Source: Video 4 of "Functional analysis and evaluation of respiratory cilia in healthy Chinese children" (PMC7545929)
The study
The authors brush the inferior nasal turbinate of healthy Chinese children and adult volunteers in Hong Kong, without topical anaesthetic, and examine the ciliated epithelium by high-speed video microscopy and electron microscopy to set reference ranges for ciliary beat frequency, beat pattern and ultrastructure.

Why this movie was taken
Strips of living epithelium were recorded in three profiles: from the side, from above, and with cilia beating towards the observer. This is an above-view recording from one subject, whose age is not given. Cells are unstained, in medium 199 in a slide chamber on a 37 °C stage, seen through a ×100 interference contrast lens, so grey levels are optical contrast, not a marker. Single panel with black side borders. The method states recording at 500 frames per second; the playback speed of this file is not stated, and no clock or scale bar is visible in the frames supplied.

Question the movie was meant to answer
Seen from above, how do the cilia move, along what path, and how does the movement compare across the surface?

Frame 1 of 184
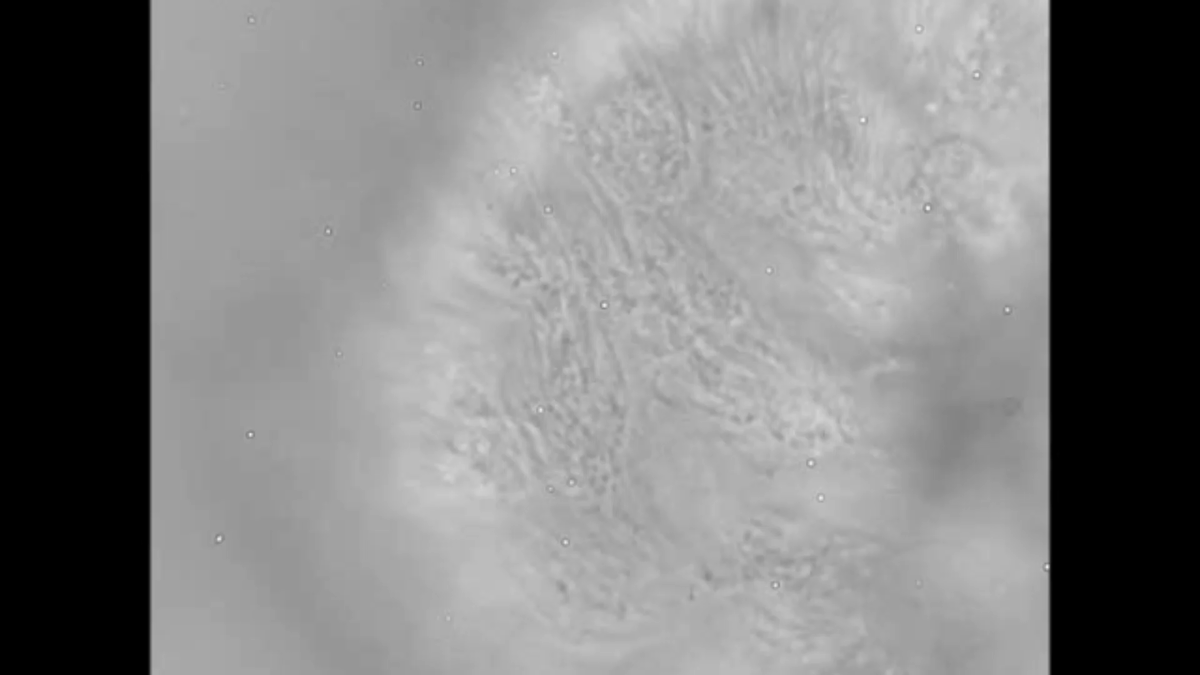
Multiciliated cells of the nasal lining carry the motile cilia here, on a scrap of living epithelium viewed from above. Each such cell is known to bear a couple of hundred cilia, each about 6–7 µm long. Dynein arms on their nine outer doublets slide the microtubules using ATP, and the anchored axoneme turns sliding into bending. A fast, nearly straight effective stroke pushes mucus, and a slower, bent recovery stroke returns the cilium through the watery layer beneath. Transport needs basal bodies aligned within and between cells, and neighbours slightly out of phase, so that metachronal waves form. The above view tests this: a healthy cilium should sweep back and forth with little sideways deviation, whereas some ultrastructural defects turn the path into a circle.

The cilia now stand at different angles across the strip. Some patches look stippled, probably tips or shafts seen nearly end-on, while adjacent ones show parallel streaks, where cilia lean over and lie along the focal plane. Such a mixture fits different phases of the beat, but the domed tissue, with its blurred ciliary fringe, also changes the viewing angle. Smoother areas between tufts may be non-ciliated cells or surface out of focus. One still frame cannot establish beating, direction or frequency.

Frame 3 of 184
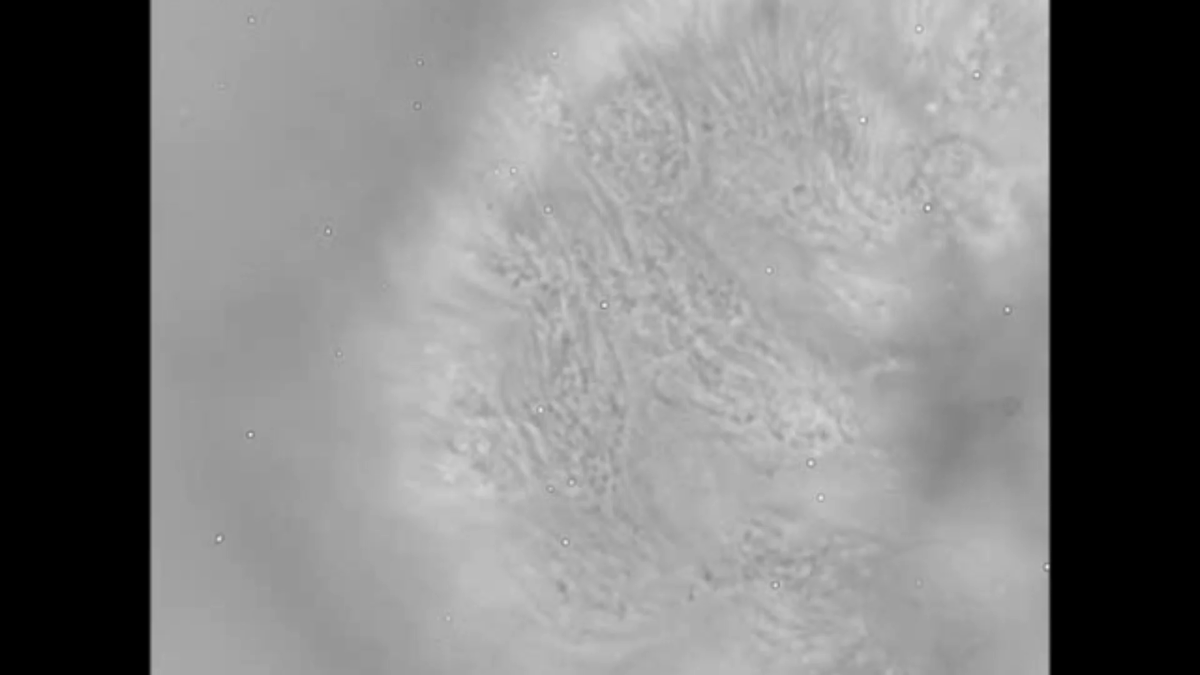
The cilia show no measurable movement over these three frames: the stippled tufts and the leaning, parallel shafts beside them keep their arrangement, and no tuft starts a stroke. This does not mean the cilia are immotile. The three pictures agree almost exactly, so the file has probably repeated a single camera image, and little or no biological time need have passed. Healthy nasal cilia at 37 °C are known to beat at about 10–15 Hz (PMC8471803), so a full cycle would take some 70–100 ms, or 33–50 camera frames at the stated 500 per second. Even three truly separate frames would sample only a few per cent of it. Dyneins could be sliding the doublets fully while nothing shows here. Beating, stroke direction and coordination between cells remain untested.

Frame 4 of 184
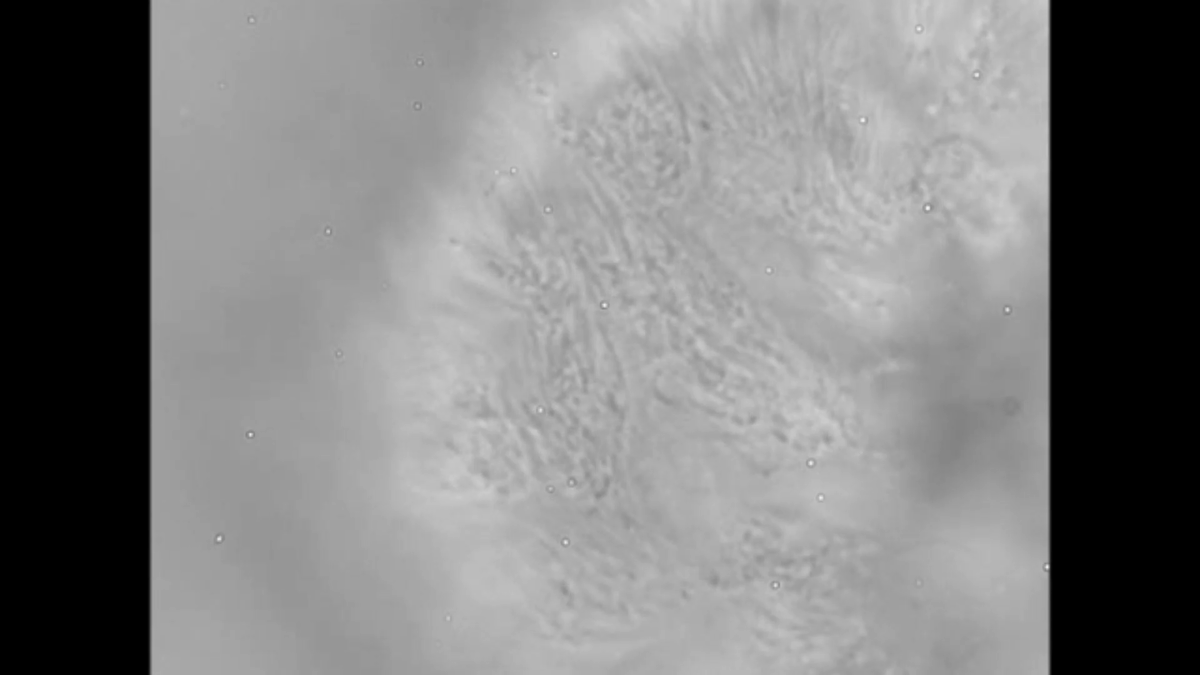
Cilia in several tufts have now changed posture, the first sign in this movie that they move. In the central and lower-left tufts, some end-on dots have given way to short oblique streaks, as if shafts have tilted further into the focal plane. The rounded upper tuft shifts inward, away from the fringed rim of the strip, while its neighbour near the top edge moves slightly the other way. The strip as a whole is therefore not drifting; the cilia move over their cells. Dynein-driven sliding, turned into bending, is the likely cause, and the opposite shifts fit tufts at different phases of the beat, though focus on the domed surface could contribute.

The step is small, roughly a tenth of the spacing between neighbouring streaks, as expected if about 2 ms separates this image from the last. Stroke direction, frequency and wave coordination cannot be judged from one step.

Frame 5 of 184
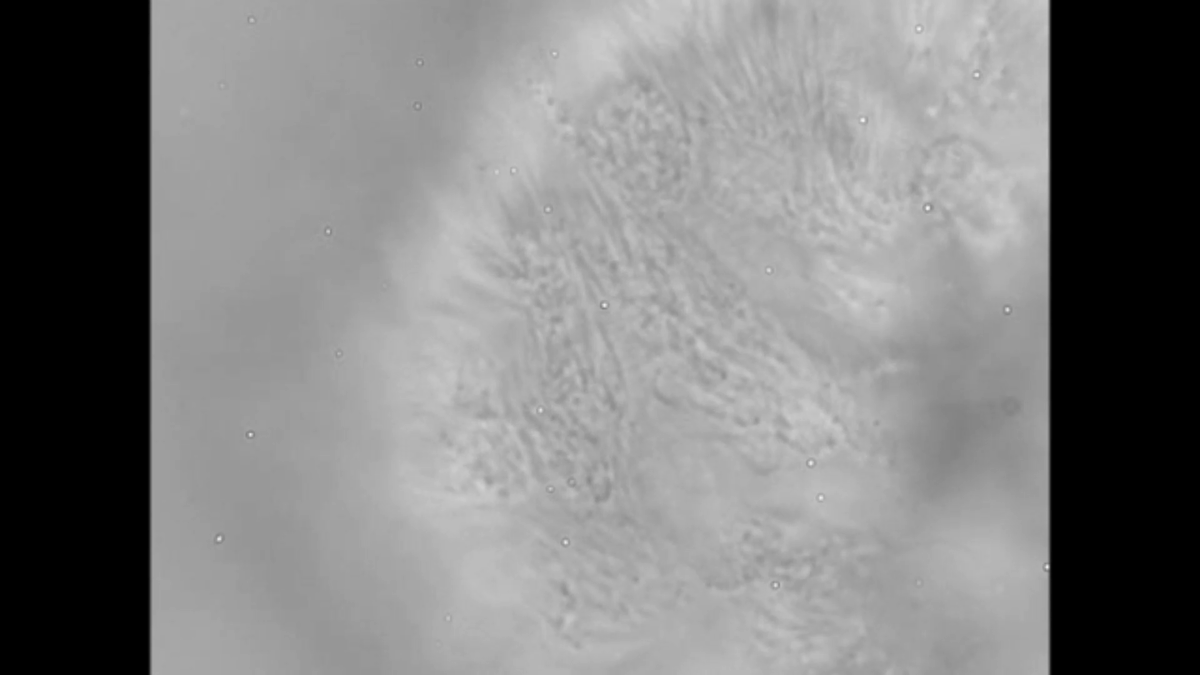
The cilia keep moving over a second consecutive interval, which makes active beating more likely than a single focus jump. Along the left margin, short dark tips that stood out in the previous frame have blurred or given way to oblique shafts fanning outward, probably as the cilia swing through the focal plane. The lower-left stipple has rearranged too, while the curved outline beside the smooth area barely shifts. The tissue is therefore not drifting as a whole, and tufts probably sit at different phases.

The rounded upper tuft and the long-shafted tuft beyond the smooth area continue in the direction they took before, inward and away from the fringed rim. Each step is still only about a tenth of the spacing between shafts, so this is a slow, continuous movement rather than a scramble. It could be a recovery stroke, or a slow part of the effective one. No cilium has yet visibly reversed, so a back-and-forth path and a metachronal wave remain unshown.

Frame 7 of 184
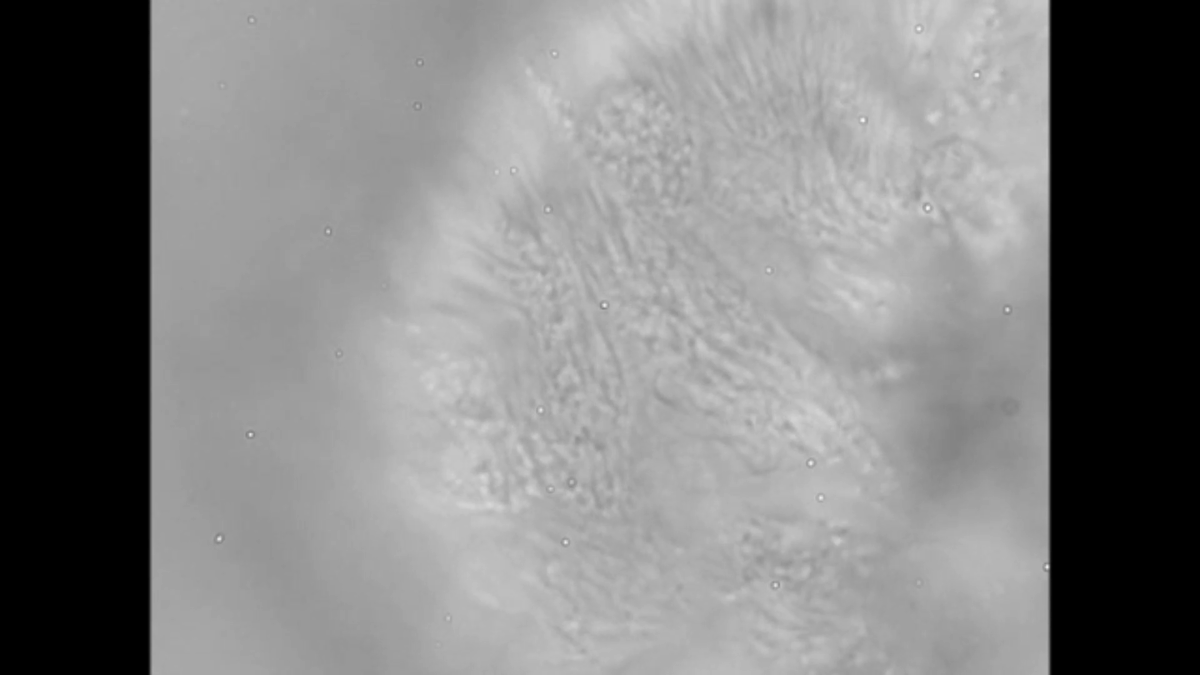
The cilia continue through their beat smoothly, with different tufts at different points. In the rounded upper tuft, the shafts sharpen into separate bright dots, as expected if their tips come end-on into the focal plane. In the lowest tuft beside the left margin, dark dots give way to fine slanting streaks, so those cilia are probably leaning over. Along the left margin, tips turn from dark to bright, probably because they cross focus rather than change structure.

On the far side of the smooth area, the parallel shafts now reach further past the tuft's outer edge, away from the central cells. This is the first hint of a sweep direction, but whether it is an effective or recovery stroke is unclear. The curved outline stays put, again arguing against tissue drift or a global refocus. Neighbouring tufts out of step could belong to a metachronal wave, but no phase front or reversal is visible yet.

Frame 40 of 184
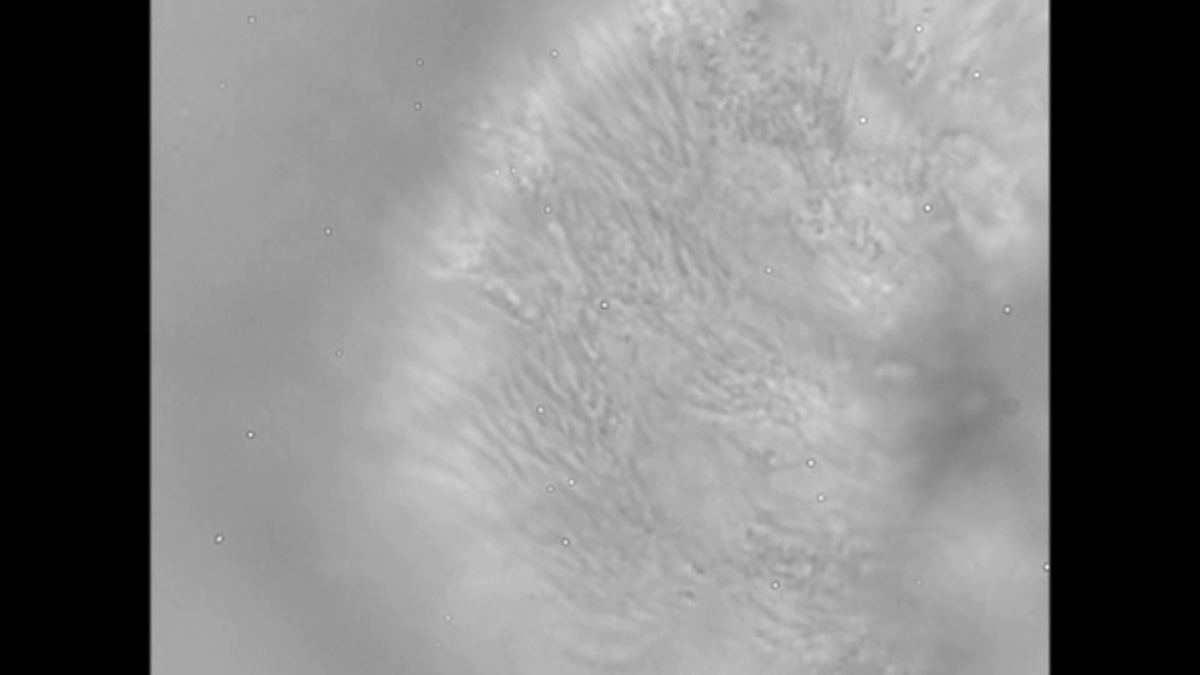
The cilia have now reversed, the first half of a back-and-forth beat shown here. The rounded upper tuft stops its slow inward movement at about frame 10 and swings quickly toward the fringed rim, fastest near frame 17. It then lies almost still as long slanting shafts. Its neighbour near the top edge does the reverse, creeping inward until its long shafts become stipple, and is only now turning rimward. Opposite changes in adjacent tufts rule out refocusing and show neighbours at different phases, as a metachronal wave requires.

The left-hand tufts swing rimward at about frames 20–30, the middle of the band before its lower end, and now lean as a parallel fan along a broadly similar axis, probably reflecting aligned basal bodies. A quick swing followed by a near-pause suggests that rimward is the effective direction, because tracked tracheal cilia are known to make a fast effective stroke, slow down, then recover (PMC6197291).

About one frame in five repeats the last, leaving 26 new images, or 52 ms if each is one camera frame: less than a normal cycle.

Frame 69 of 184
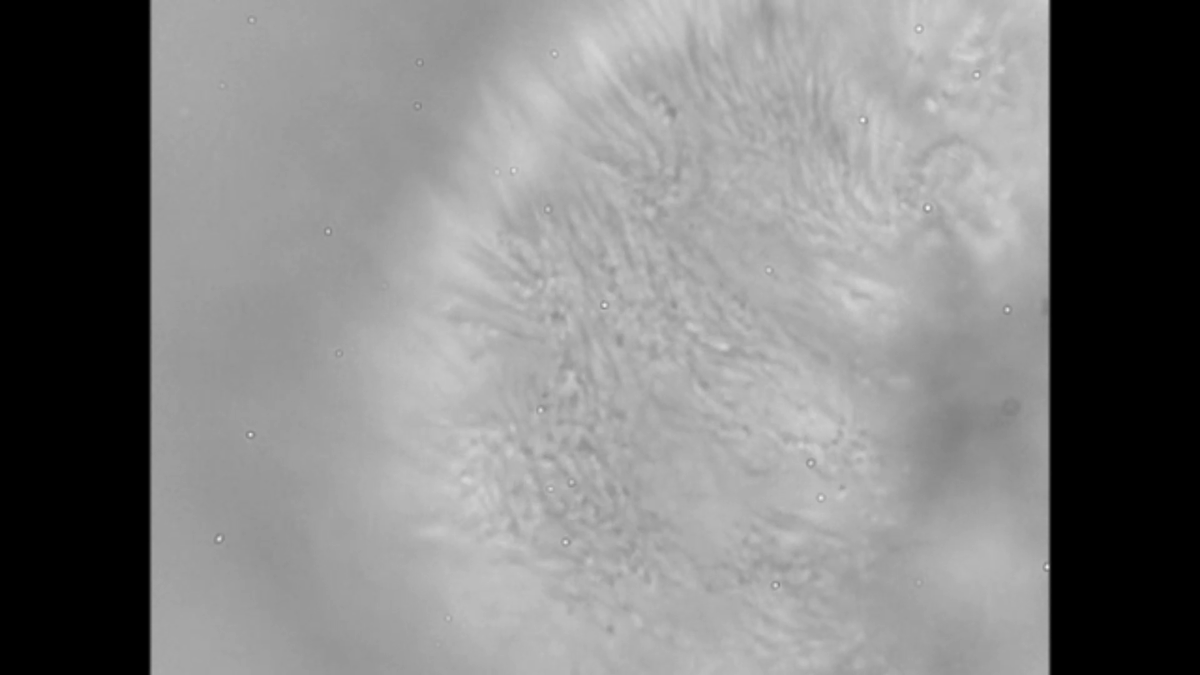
The cilia are beating repeatedly, and a full cycle can now be timed. The rounded upper tuft has crept inward from its slanting shafts to end-on dots over roughly frames 45–58, then swung rimward into shafts again, fastest near frame 65. Its previous rimward swing peaked near frame 17. Discounting repeated images, the two are 38 new images apart, or 76 ms and about 13 Hz if each is one camera frame at 500 per second. That lies within the known 10–15 Hz (PMC8471803).

The tuft near the top edge swung rimward at about frame 45, nearly half a cycle out of step, and has gone from stipple to long shafts. The lower-left fan, moving slowly inward, has become stippled.

The upper tuft's swing takes about seven new images and its inward return about twice as many, so the rimward movement is probably the effective stroke. The shafts lean along nearly the same axis as before, which favours a planar sweep. The rounded cell and lower smooth patch persist.

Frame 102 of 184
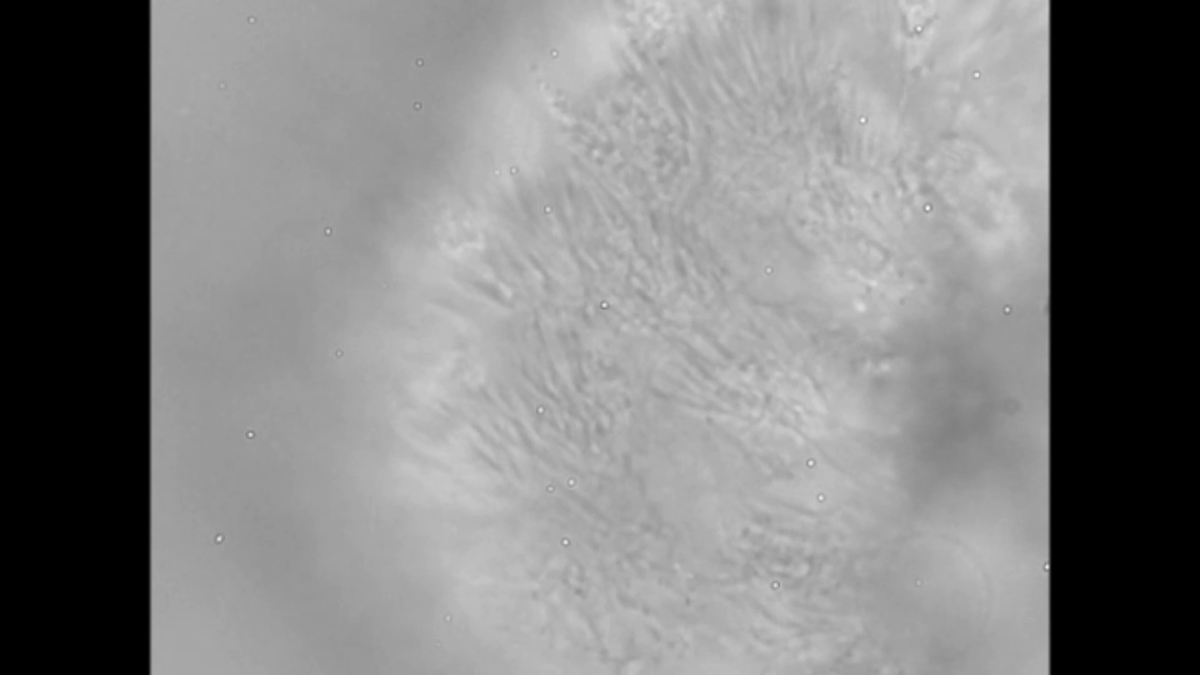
The cilia keep beating in every focused tuft, without any visible loss of activity. The rounded upper tuft lay nearly still as shafts for much of this interval, then moved slowly inward and is now end-on dots. Its neighbour near the top edge went through the opposite sequence: shafts to stipple, then a rimward swing near frame 91 that restored its long shafts. The tuft beyond the smooth upper area has gone from long shafts to stipple. The lower-left tuft swung quickly rimward at about frame 80 and has returned to the parallel fan it held at frame 40.

The two regions do not keep the same time. The top-edge tuft's swing came 37 new images after its last, about 13.5 Hz if each is one camera frame, whereas the left-hand band took 48, about 10 Hz. Neighbouring cells are therefore beating at slightly different rates, so their phase difference changes from one cycle to the next.

The shafts still lie along nearly the same axis, consistent with stable basal-body alignment and a planar sweep.

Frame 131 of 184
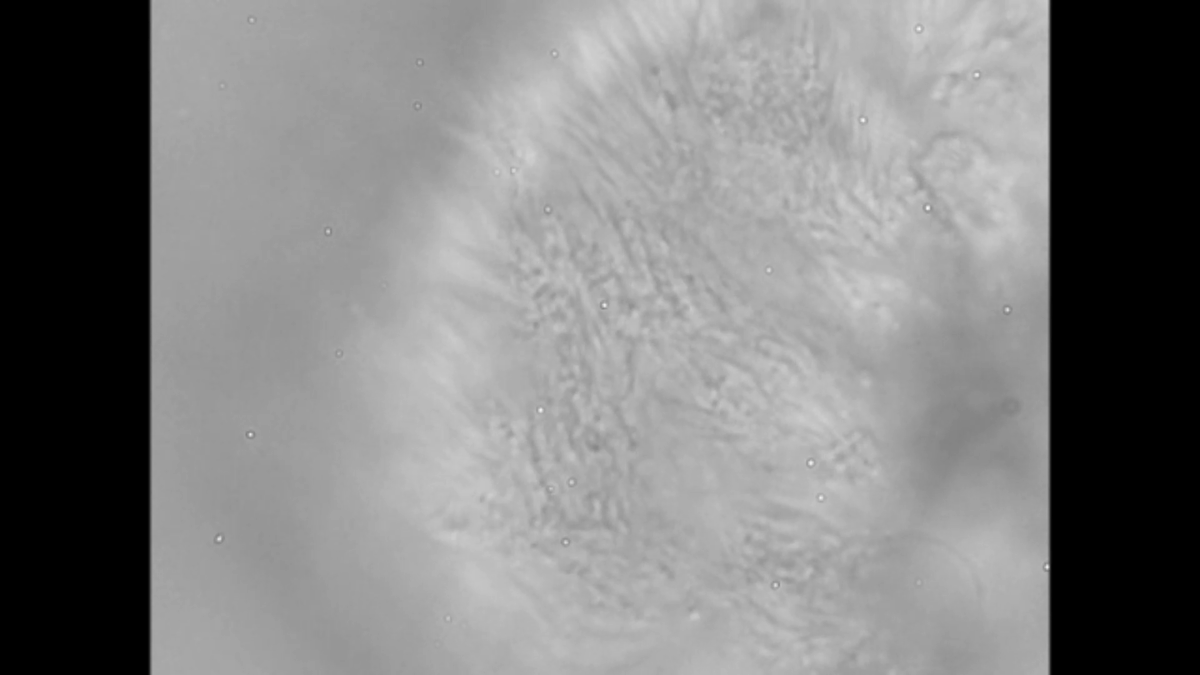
The cilia are still beating in all focused tufts, with no patch falling still and no loss of ciliated surface; the rounded cell and the lower smooth patch persist. The rounded upper tuft swung rimward near frame 114, 39 new images after its previous swing (about 13 Hz if each is one camera frame), and now leans as long shafts. Its neighbour near the top edge has moved slowly inward and come end-on.

The left-hand band shows a phase front. At about frame 115 cilia at its upper end are already stippled while those lower down still lean as a fan. Over the next ten frames the stipple spreads downward until it forms one continuous band, probably spanning several cells. Successive cilia reaching the same posture in order is what a metachronal wave produces.

Over the last few frames the band begins to turn rimward as short, steep shafts. The same steep posture appeared in this band near frames 17 and 75, just before a rimward swing, so it is a regular phase of the beat and not a change of sweep axis.

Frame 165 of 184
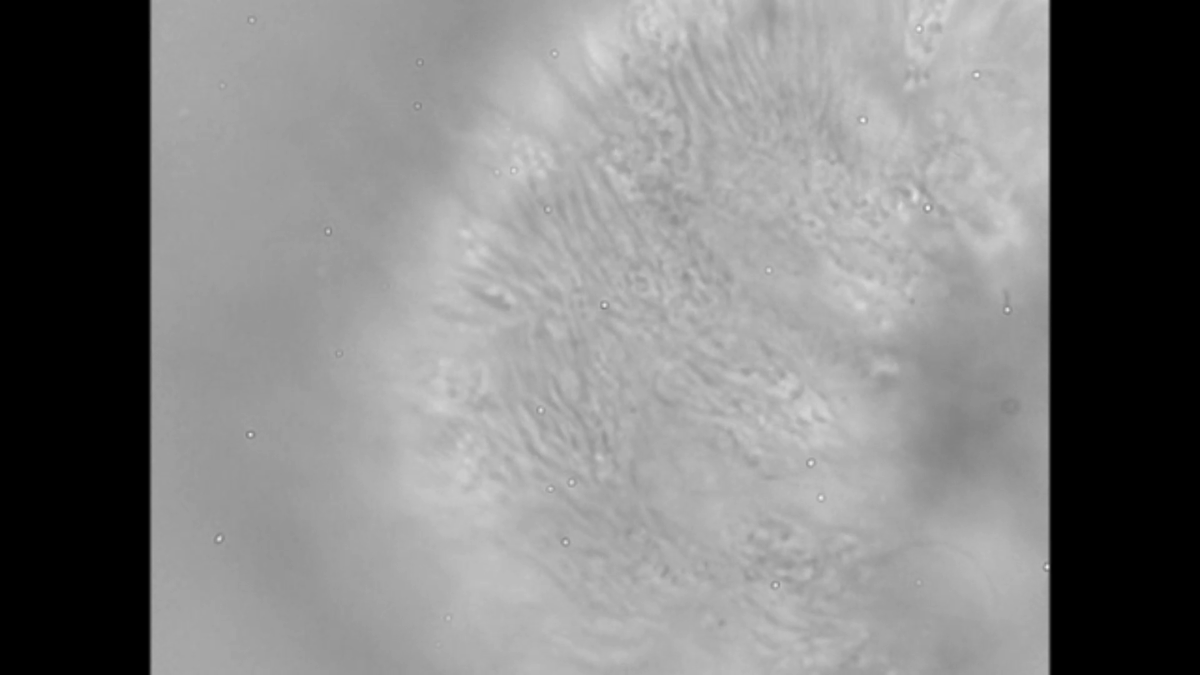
The cilia are still beating in all focused tufts, and the tissue is functionally unchanged: the ciliated surface and the lower smooth patch persist. The left-hand band that stood end-on swung quickly rimward, its upper end near frame 135, its middle near 137 and its lower end near 141, and now leans as parallel shafts. The phase front therefore runs down the band during the stroke as well, which supports metachrony there. The tuft near the top edge swung rimward near frame 142 and also lies as long shafts; its side next to the rounded upper tuft moves before its far side. The rounded tuft moved slowly inward to stipple and has now begun its own rimward swing.

The left-hand swing came 45 new images after the last one, about 11 Hz if each is one camera frame, and the top-edge tuft's 41 after, about 12 Hz.

The left-hand shafts again lean much as in earlier fans, which fits a stable sweep axis. Shafts splay towards the rim, probably because the tissue is domed.

